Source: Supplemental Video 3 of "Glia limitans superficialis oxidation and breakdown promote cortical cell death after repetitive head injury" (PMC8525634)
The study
The authors compress a small area of thinned skull over the mouse cortex to cause a mild traumatic brain injury, repeat it 24 h later (reinjury), and study the brain's surface barrier and the responding immune cells.

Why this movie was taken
It compares living, anaesthetised LysM-gfp/+ reporter mice injected i.p. right after the second injury with vehicle (PBS, Part 1) or glutathione (GSH, a free radical scavenger, Part 2), shown one after the other. Two-photon imaging through the thinned skull at 30 h after the first injury, about 30 min per recording. Green: LysM-GFP myelomonocytic cells. Red: vessels, labelled with i.v. Evans blue. Top panel: xy maximum projection; bottom panel: xz projection of the same volume (depth; z axis arrow up). The methods give 3 µm z steps. Clock in h:min; scale bar 40 µm.

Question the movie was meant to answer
How do the number, position and behaviour of LysM-GFP cells compare between vehicle- and GSH-treated reinjured mice?

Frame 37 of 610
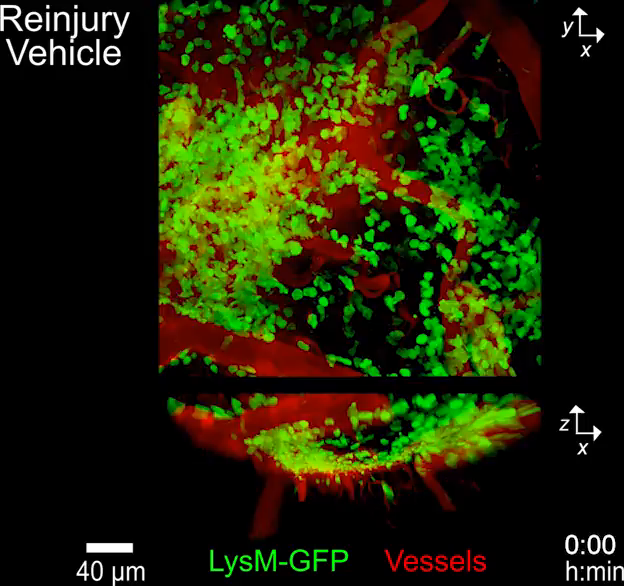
The brain's surface barrier lies beneath the thinned skull: the dura, the pia-arachnoid with its large surface vessels, and the glia limitans, the astrocyte endfoot layer that seals the cortex where penetrating vessels enter. LysM-GFP marks mainly neutrophils and monocytes/macrophages, which in uninjured mice stay largely in the blood, with some macrophages resident in the meninges. Compression kills meningeal and glial cells, and in related injury models the resulting oxidative stress and danger signals such as ATP recruit myeloid cells. A second hit at 24 h strikes tissue already inflamed, and this comparison probes whether scavenging free radicals with GSH changes that response.

In this vehicle-treated mouse, 6 h after reinjury, recruitment is already massive. Hundreds of mostly compact, roughly 10 µm cells, probably chiefly neutrophils and monocytes, cover about 44% of the field, between and along the vessels, packed almost edge to edge in one region. In depth, nearly all lie at or above the level from which penetrating vessels descend, so most infiltrate appears meningeal, with only a few GFP cells deeper. The depth panel is drawn in perspective, enlarging nearer cells, so its bowl shape is not a reliable tissue contour. Many cells share the Evans blue signal, suggesting leaked dye around or within them, although overlap in projection could contribute. Motility cannot yet be judged.

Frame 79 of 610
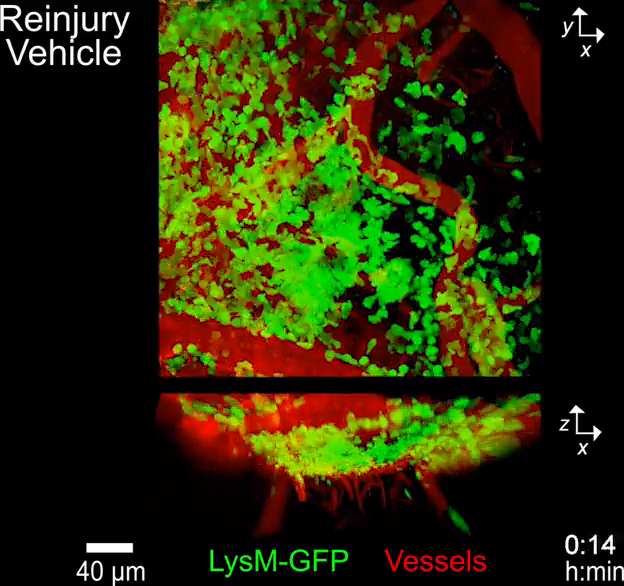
The infiltrate is highly motile and is gathering into clusters that resemble neutrophil swarms; in single meningeal compression injury, neutrophils swarm into the meninges within an hour [PMC11131220]. Over 14 min, GFP cells between the dense patch and the curving surface vessel change from scattered and rounded to irregular or elongated, and their coverage of that gap rises from about 27% to 69%. From about 6 min they merge into a tight aggregate at the patch's edge, which then expands, and a smaller cluster forms beside it. Meanwhile cells beyond the vessel thin from about 29% to 14% coverage, so redistribution probably contributes, although fresh recruitment cannot be excluded because coverage of the whole field also rises, from 44% to 49%. In other tissues, dying cells trigger swarming and neutrophils amplify it with leukotriene B4; that relay is a guess here.

Cells along the curving vessel keep changing position, consistent with crawling on its wall. In depth, the clusters stay at the level of the superficial infiltrate, above the penetrating vessels. One GFP cell appears deep beside a descending vessel and shifts slightly upward, so it is not evidence of invasion from the surface.

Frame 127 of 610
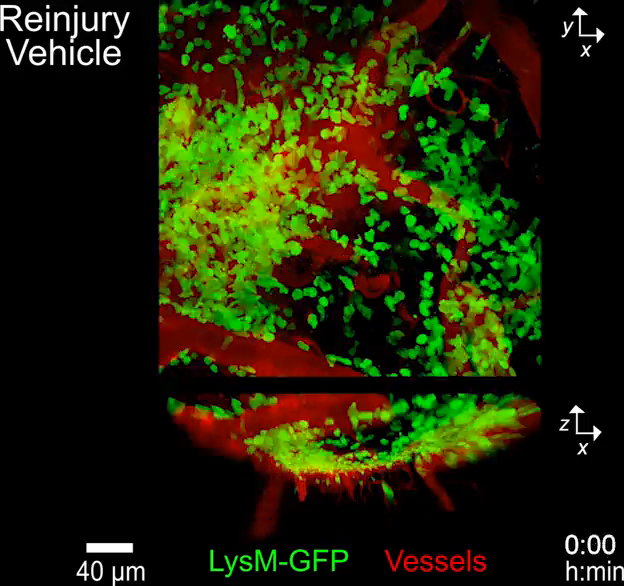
The swarms prove transient, but not everywhere. From 0:14 to 0:22, the main aggregate and its satellite loosen into separate, irregular and elongated cells that keep rearranging; the satellite loses its tight packing by about 0:20. The angle where a branch meets the curving vessel behaves differently: cells were crowded there by 0:12–0:14, stay dense, and pack most tightly at 0:26, so one part of the aggregate persists and re-tightens as the rest opens. In other tissues, neutrophils stop responding within swarms partly because GRK2 desensitises their LTB4 and CXCL2 receptors [PMC9038224]; desensitisation could help the aggregates here loosen, while a longer-lasting cue or adhesion holds cells in the angle.

Meanwhile GFP cells accumulate along the branch, forming a band brighter than the tissue beside it from about 0:18. This suggests adhesion or perivascular gathering, but projection cannot say whether they lie inside or outside the wall. Most cells remain superficial. The deep cell seen earlier beside a descending vessel continues upward to about 0:20–0:22, and others appear deep from 0:20–0:22 and also shift upward, while the vessels hold still. Perspective in the depth panel blurs true distance, but none visibly enters from the surface.

The clock now reads 0:00 again, so the scattered, rounded cells mark a replay of the same vehicle recording, not sudden dispersal.

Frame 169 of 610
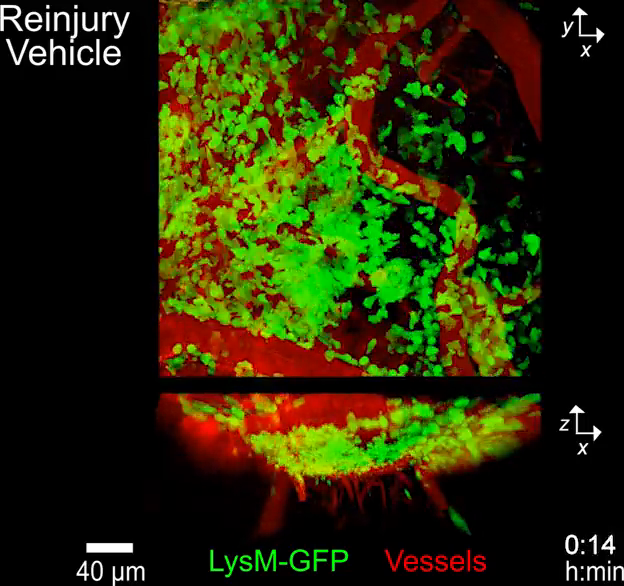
This second pass through the same 0:00–0:14 vehicle recording is not a new swarming episode, but it clarifies how the swarm builds. Cells in the gap between the dense patch and the curving vessel become irregular first, by about 4–6 min. Compaction starts at the patch's edge by 0:04–0:06 and then spreads toward the vessel, so that by 0:12–0:14 dense packing also reaches the angle beneath the branch. The satellite cluster gathers by 0:10 and is tighter by 0:14, as neighbouring gap cells join the aggregate. Shape change alongside early crowding fits cells polarising toward a local attractant, possibly from a dying cell, though no trigger is visible.

The response is uneven: a row of rounded cells beside the vessel's lower limb stays largely in place, perhaps less exposed to the cue or held by adhesion. A small rosette on the upper vessel also persists from 0:06. Cells thin out beyond the vessel as the gap fills. The field drifts by only about 4 µm, too little to explain that loss, so inward movement is the likelier cause, although the sharpening vessel outline shows that image clarity also changes.

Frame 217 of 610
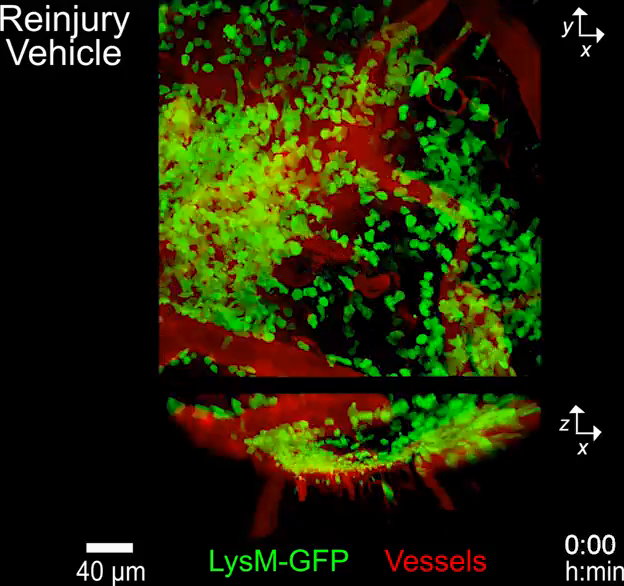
The swarm loses its tight packing faster than it gained it, while many of its cells remain. On this second pass, the satellite cluster begins shedding cells by 0:16 and has opened by about 0:20; the neighbouring aggregate is clearly looser by 0:18 and mostly separate cells by 0:20–0:22. GFP coverage of the gap peaks only at 0:16 and is still about 58% at 0:24, so dispersal within the tissue explains the loss better than mass cell death. This fits fading attractant or receptor desensitisation, neither visible here.

The tight focus in the branch angle at 0:26 is not a wholly new one. Cells there were dense while the main swarm was intact, loosen only partly, and repack. It lies about 100 µm from the old core, so nearby cells that never left could supply it without travel from the core, although individuals cannot be tracked. A band of GFP cells also emerges along the branch by 0:18.

A rounded cell at the curving vessel's bend seems to hold its place from 0:22 to 0:24, suggesting firm adhesion, inside or outside the wall. The return to 0:00 restarts the vehicle recording, so nothing yet bears on GSH.

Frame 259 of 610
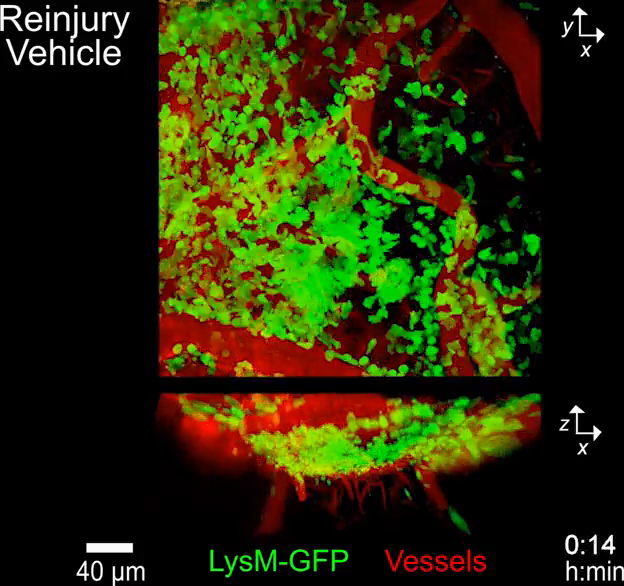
This third pass through the same 0:00–0:14 vehicle recording adds no new swarm, but the depth view adds where it stays. As the gap cells converge, they fill the dark hollow in that view. The panel is drawn in perspective and the hollow fills in step with the cell-poor gap seen from above, so this shows cells spreading across the surface layer, not that layer thickening. The swarm does not extend down among the penetrating vessels, which suggests a barrier beneath it; the pia and glia limitans are the probable candidates, though neither is labelled.

The deep GFP cell first appears faintly at about 0:06–0:08 at the lowest part of the volume, then lies elongated beside the descending vessel by 0:12 and slightly higher by 0:14. This supports arrival from below or from outside the volume, perhaps along or inside the vessel, rather than from the swarm.

At the curving vessel's elbow, GFP cells are stretched thin along the wall by 0:14, consistent with crawling or flattened adhesion. GSH treatment remains untested here.

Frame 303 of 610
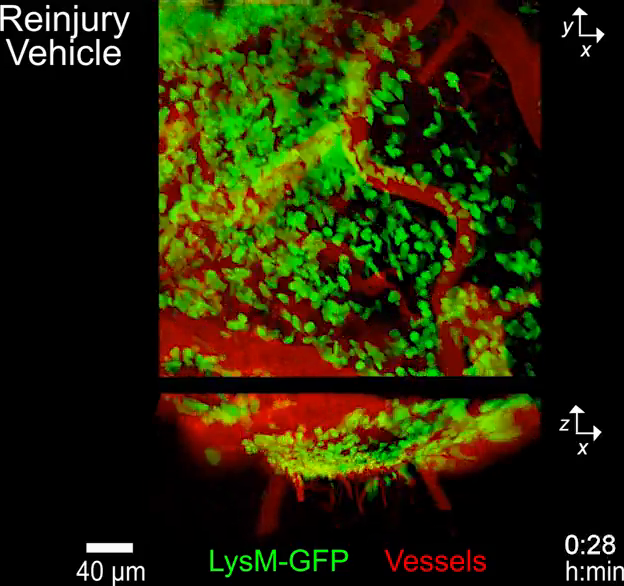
On this third pass, the end of the vehicle recording shows the gap cells dispersed but not at rest. The satellite and main aggregate have largely opened by 0:20–0:22, and the freed cells are elongated or irregular through 0:24. By 0:28, a time point not described before, they lie separate and coverage of the gap has fallen to about 43%, yet several are still clearly elongated, so they have not simply returned to the rounded state of 0:00. The local attractant has probably waned while motility continues.

The branch remains the exception: its GFP band is continuous, and the focus in its angle persists at 0:28, looser than at 0:26.

In depth, a GFP cell on the side away from the earlier deep cell appears at 0:20 and rises until 0:28 while the vessels hold still. It also moves outward, which simple recession from the viewer in this perspective view would not produce, so real ascent is likely, though its distance cannot be measured. A large central deep cell also shifts upward from 0:22, which recession could partly explain. Together with the first deep cell, they strengthen the case for traffic toward the surface; their routes, vascular or parenchymal, are unclear.

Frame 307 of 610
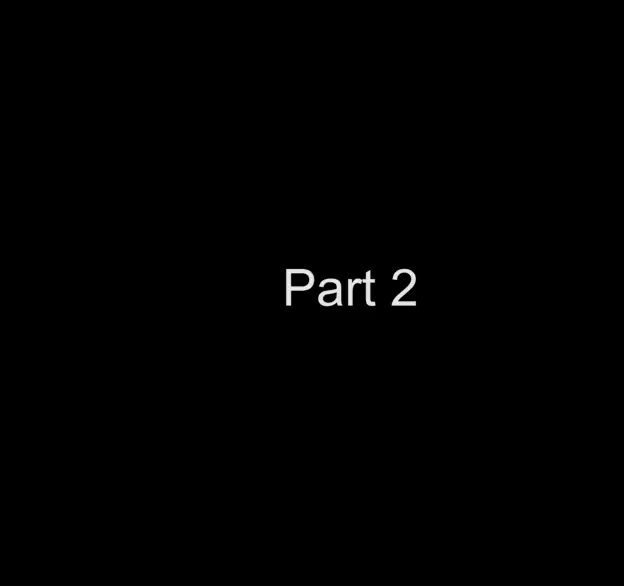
The infiltrate shows no further change before the vehicle recording ends at 0:28, and the title card marks the switch to a different, GSH-treated mouse. The vehicle animal leaves a clear baseline: hundreds of LysM-GFP cells, mostly superficial, covering nearly half the field throughout; swarms that build over about 14 min and lose their packing in less than 10; a persistent band and focus at one branch; and a few deeper cells near descending vessels.

In a single compression injury, meningeal macrophages die rapidly, which has been attributed to vascular leak and reactive oxygen species, the glia limitans is damaged secondarily, and neutrophils swarm into the meninges [PMC11131220]. If free radicals also drive the response to a second hit, GSH should probably leave fewer dying cells to release danger signals, and so fewer recruited cells and weaker swarming. Alternatively, the cells might still arrive but take up different positions or move differently. Any contrast will be between two animals and two fields, so differences in injury severity or site could contribute.

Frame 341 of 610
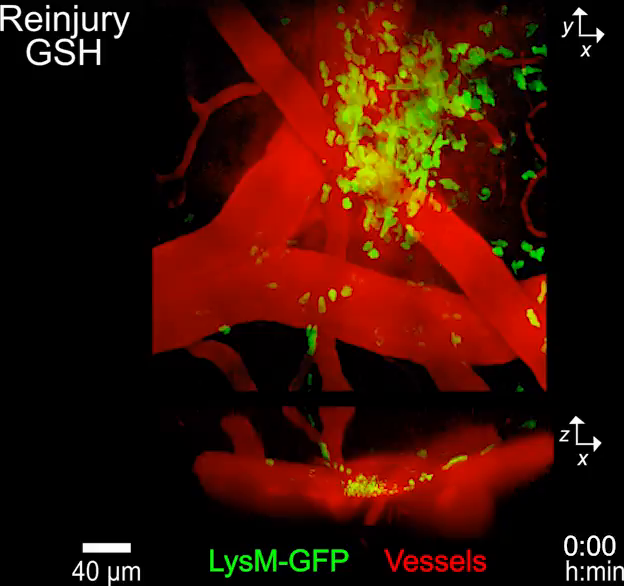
Even with glutathione given right after the second hit, this mouse still recruits myeloid cells strongly, but the infiltrate is smaller and more confined than in the vehicle mouse: GFP cells cover about 13% of the field, against 44% there at the same clock time. They crowd into one patch, roughly 100 by 200 µm, over and between converging vessels. Smaller groups lie to one side, and much of the surrounding tissue is nearly empty. This fits a smaller zone of cell death releasing danger signals, if GSH protected tissue, but a milder or off-centre injury could look the same.

A few rounded cells sit over the large vessel, perhaps adherent to its wall, and elongated cells line or occupy a narrow branch, a possible supply route. In depth, the cells fit a single superficial level. Perspective shrinks the distant patch into a knot and makes nearer cells and branches appear to rise, so neither the apparent curve nor those rising branches is a true slope. A stub of vessel descends beneath the knot, as a penetrating vessel would, so upward is probably skullward here too. One time point cannot reveal motility.

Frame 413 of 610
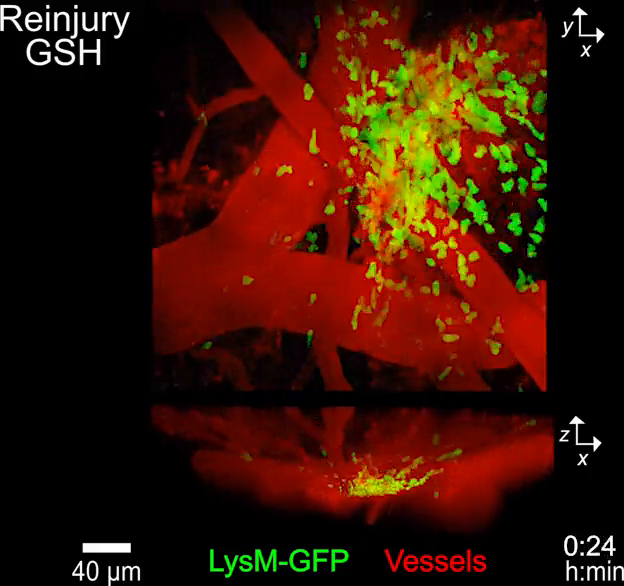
Glutathione has not stopped swarming in this mouse. The infiltrate contracts into a dense core by about 0:06–0:08 and holds it to 0:20, with rim cells separating from 0:16 and packing easing by 0:22–0:24, although the core remains occupied. GFP cells spread into the tissue beside it, rising from about 6% to a third of that area by 0:18, many compact or irregular, and more appear over the large vessel. Coverage of the whole field grows from 13% to 19%. Arrivals and the unpacking of overlapping cells could both contribute.

Elongated cells in the narrow branch diminish sharply by 0:18, consistent with that route feeding the patch, though none can be traced. In depth, the apparent fan beside the knot mirrors this sideways spread, seen in perspective. One GFP cell lies deeper, at the penetrating stub beneath the knot, from 0:16 to 0:20, then is no longer seen.

Evans blue haze between the vessels jumps within 2 min, peaks by about 0:08 and then fades across much of the tissue. Accumulating leak should not reverse this way, so changed imaging conditions are a strong alternative. One spot in the core stays bright relative to the vessels.

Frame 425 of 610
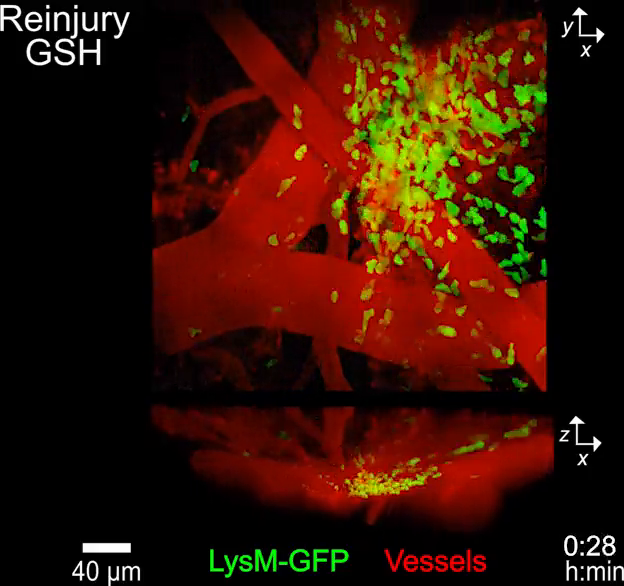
The myeloid cells keep occupying the core of the injury while packing there continues to loosen and cells at its margins keep moving, so in this GSH-treated mouse the swarm is opening without emptying. At the core's lower edge, cells join into short files by 0:26, and by 0:28 many are separate and compact. In the tissue beside the core, GFP cells regroup into small chains and an arc, with several elongated. This fits weakening attraction within the core, with retention or adhesion still holding many cells, and shifting cues around it, though none is visible.

In depth, the knot stays in place. Elongated cells line the apparent slope beside it at 0:26 and 0:28; because of perspective these are probably superficial cells toward the near side of the field, not cells climbing. They may be crawling along a vessel or meningeal surface, but inward and outward travel cannot be told apart.

The Evans blue haze in the core does not grow and dims slightly, so this interval adds no evidence for increasing leak. The core is still occupied at 0:28, as is the vehicle's branch angle, and two animals cannot attribute a difference in persistence to GSH.

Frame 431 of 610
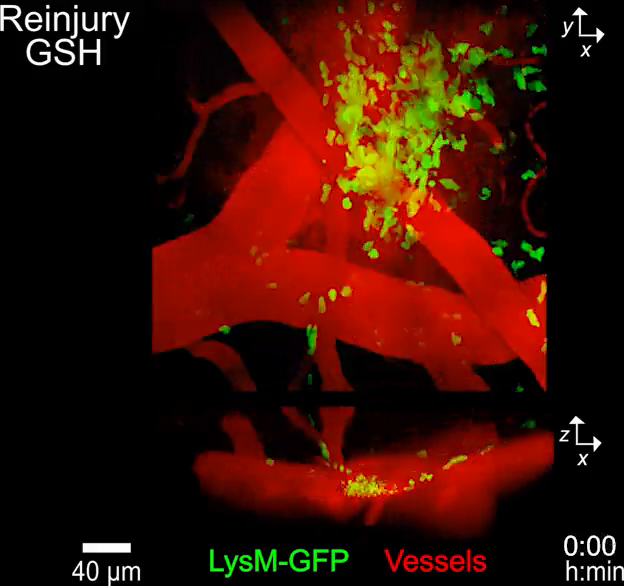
The GSH recording has restarted at 0:00, so the sudden emptying around the core is a replay and not dispersal. The jump puts the end beside the start and shows a net spread: over 28 min the infiltrate extended well beyond its original patch. The tissue beside the core, nearly empty at 0:00 at about 6% GFP coverage, reaches about 28% by 0:28, while the core stays occupied but is less tightly packed than at the start. Spread out of the core and arrival from outside the field could both supply these cells.

In depth, a file of elongated cells lies beside the knot at 0:00 and elongated cells lie there again at 0:28. The route was not continuously occupied, however: it largely empties by 0:08 and refills from about 0:18, so these are probably separate passages along the surface. Elongated cells in the narrow branch at 0:00 are gone by 0:28, consistent with delivery toward the patch or departure along the branch.

By 0:28, Evans blue is dimmer in the large vessels by about a fifth. The tissue beside the core is slightly hazier than at 0:00, but on the opposite flank the haze has returned to its starting level, so widespread leak is not shown. Small branches fade too, which points to altered optical clarity.

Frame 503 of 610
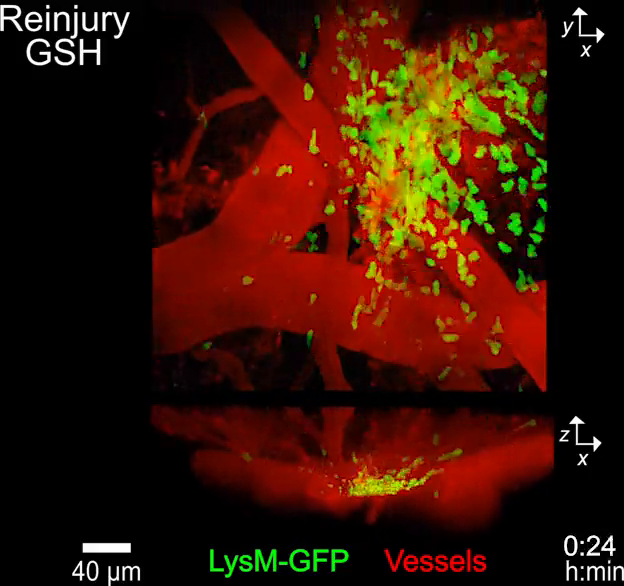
The infiltrate in the GSH-treated mouse gathers, then spreads, and this second pass through 0:00–0:24 shows the order. By 0:08 the cells pack into a single core with a tail reaching the large vessel. At the same time the file of elongated cells beside the knot in the depth view shortens and disappears, as expected if those cells join the core. The tail's tip breaks into small clumps at 0:12, and from 0:16 separate cells lie across that vessel. On the other flank, cells line the core's edge at 0:04 and extend as a chain by 0:08, before the adjoining tissue fills from about 0:14 and levels off by 0:18. Some cells therefore probably spread outward from the core, though arrivals could still contribute.

Cells remain around the narrow branch until about 0:16. At 0:08 several lie beside it, so at least some were probably outside its lumen.

Evans blue in one fixed spot of the core brightens relative to the large vessels until about 0:16 and then holds, consistent with focal leak or dye-stained damaged cells. The broader haze has a different course, appearing by 0:02 and fading after about 0:08, so it is poor evidence of leak. Whether GSH limited barrier damage cannot be judged here.

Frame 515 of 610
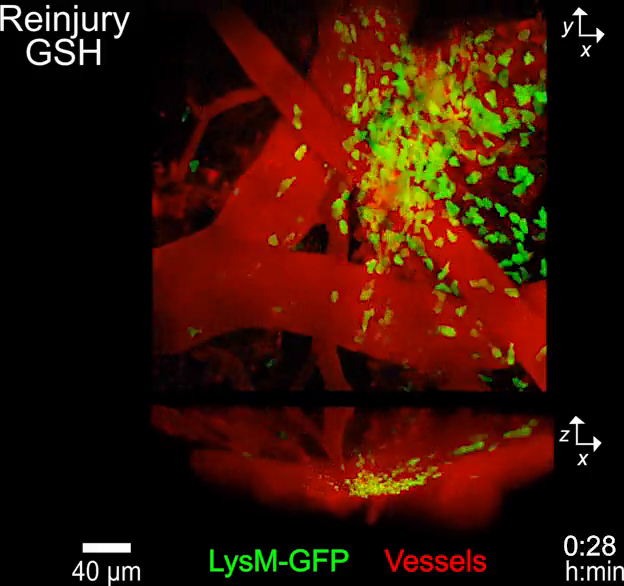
The core is loosening throughout while its centre stays occupied, so local retention or adhesion there probably outlasts the cues that packed it. At 0:26 GFP cells gather briefly into a small clump on the core's flank by the gap between the large vessels, and chains form in the adjoining tissue. By 0:28 the clump has thinned, the chains have partly rearranged, and more separate cells can be made out in and around the core.

A pair of elongated cells over the large vessel stays nearly in place from 0:24 to 0:28. Cells carried freely by blood would be gone in seconds, so these are adherent inside or lie outside the wall. Other cells over the vessels change shape and position, as crawling would produce.

In depth, elongated cells already occupy the apparent slope at 0:24, and its outer part fills further by 0:28, which could be outward movement along the surface or new arrivals. The Evans blue spot stays fixed, so continuing leak is not shown.

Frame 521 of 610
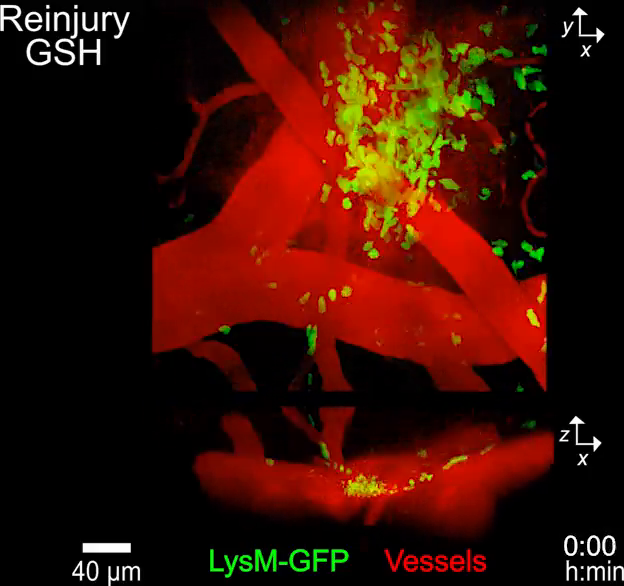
The infiltrate has not collapsed: the clock has jumped from 0:28 to 0:00, starting a third pass through the same GSH recording. Set side by side, the two ends show GFP cells redistributing along different paths. At 0:00 the depth view shows elongated cells on the narrow branch and a short trail of small cells leading to the edge of the knot; in perspective this trail includes cells lying over the large vessel. By 0:28 that trail has gone, while elongated cells again occupy the opposite side, which had emptied in between. One path therefore empties and the other is used twice, consistent with intermittent crawling along the surface, though direction cannot be read from endpoints.

The large vessels and the stub beneath them lie within about 4 µm of their starting depth, so a large depth shift is unlikely to explain the fading small branches. Lasting haze is slight: it remains a little above the starting level beside the core but not on the opposite flank. Reduced branch filling or poorer optical clarity is therefore a better explanation than widespread leak. GSH's effect remains unresolved.

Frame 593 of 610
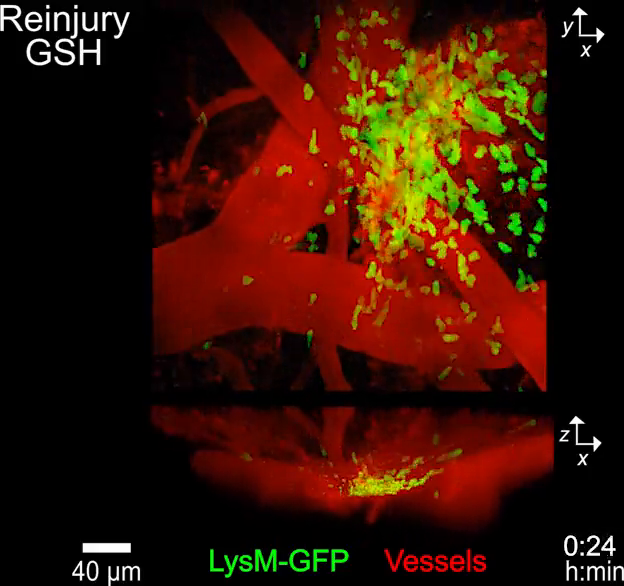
This third pass through the first 24 min of the GSH recording shows no new event, but it shows two fronts by which the infiltrate enters the adjoining tissue. An arm of GFP cells lengthens from the core's far end by 0:08, while a chain leaves its flank nearer the large vessel. Separate cells then fill the space between from about 0:14 to 0:18 and keep rearranging to 0:24. In depth, the single file at 0:00 largely empties by 0:08 and a broader fan appears from about 0:18. In this perspective view the fan corresponds to the sideways spread across the adjoining tissue, so it does not show cells moving into deeper planes.

Evans blue does not brighten in the core alone. Cell-sized specks emerge from about 0:04, and are clear by 0:08–0:12, beside a thin branch on the opposite flank, where almost no GFP cells gather. They persist while the surrounding haze fades, which favours leaked dye staining damaged cells or taken up by phagocytes over a general change in imaging, though neither is proved. If so, barrier damage may extend beyond the swarm despite GSH.

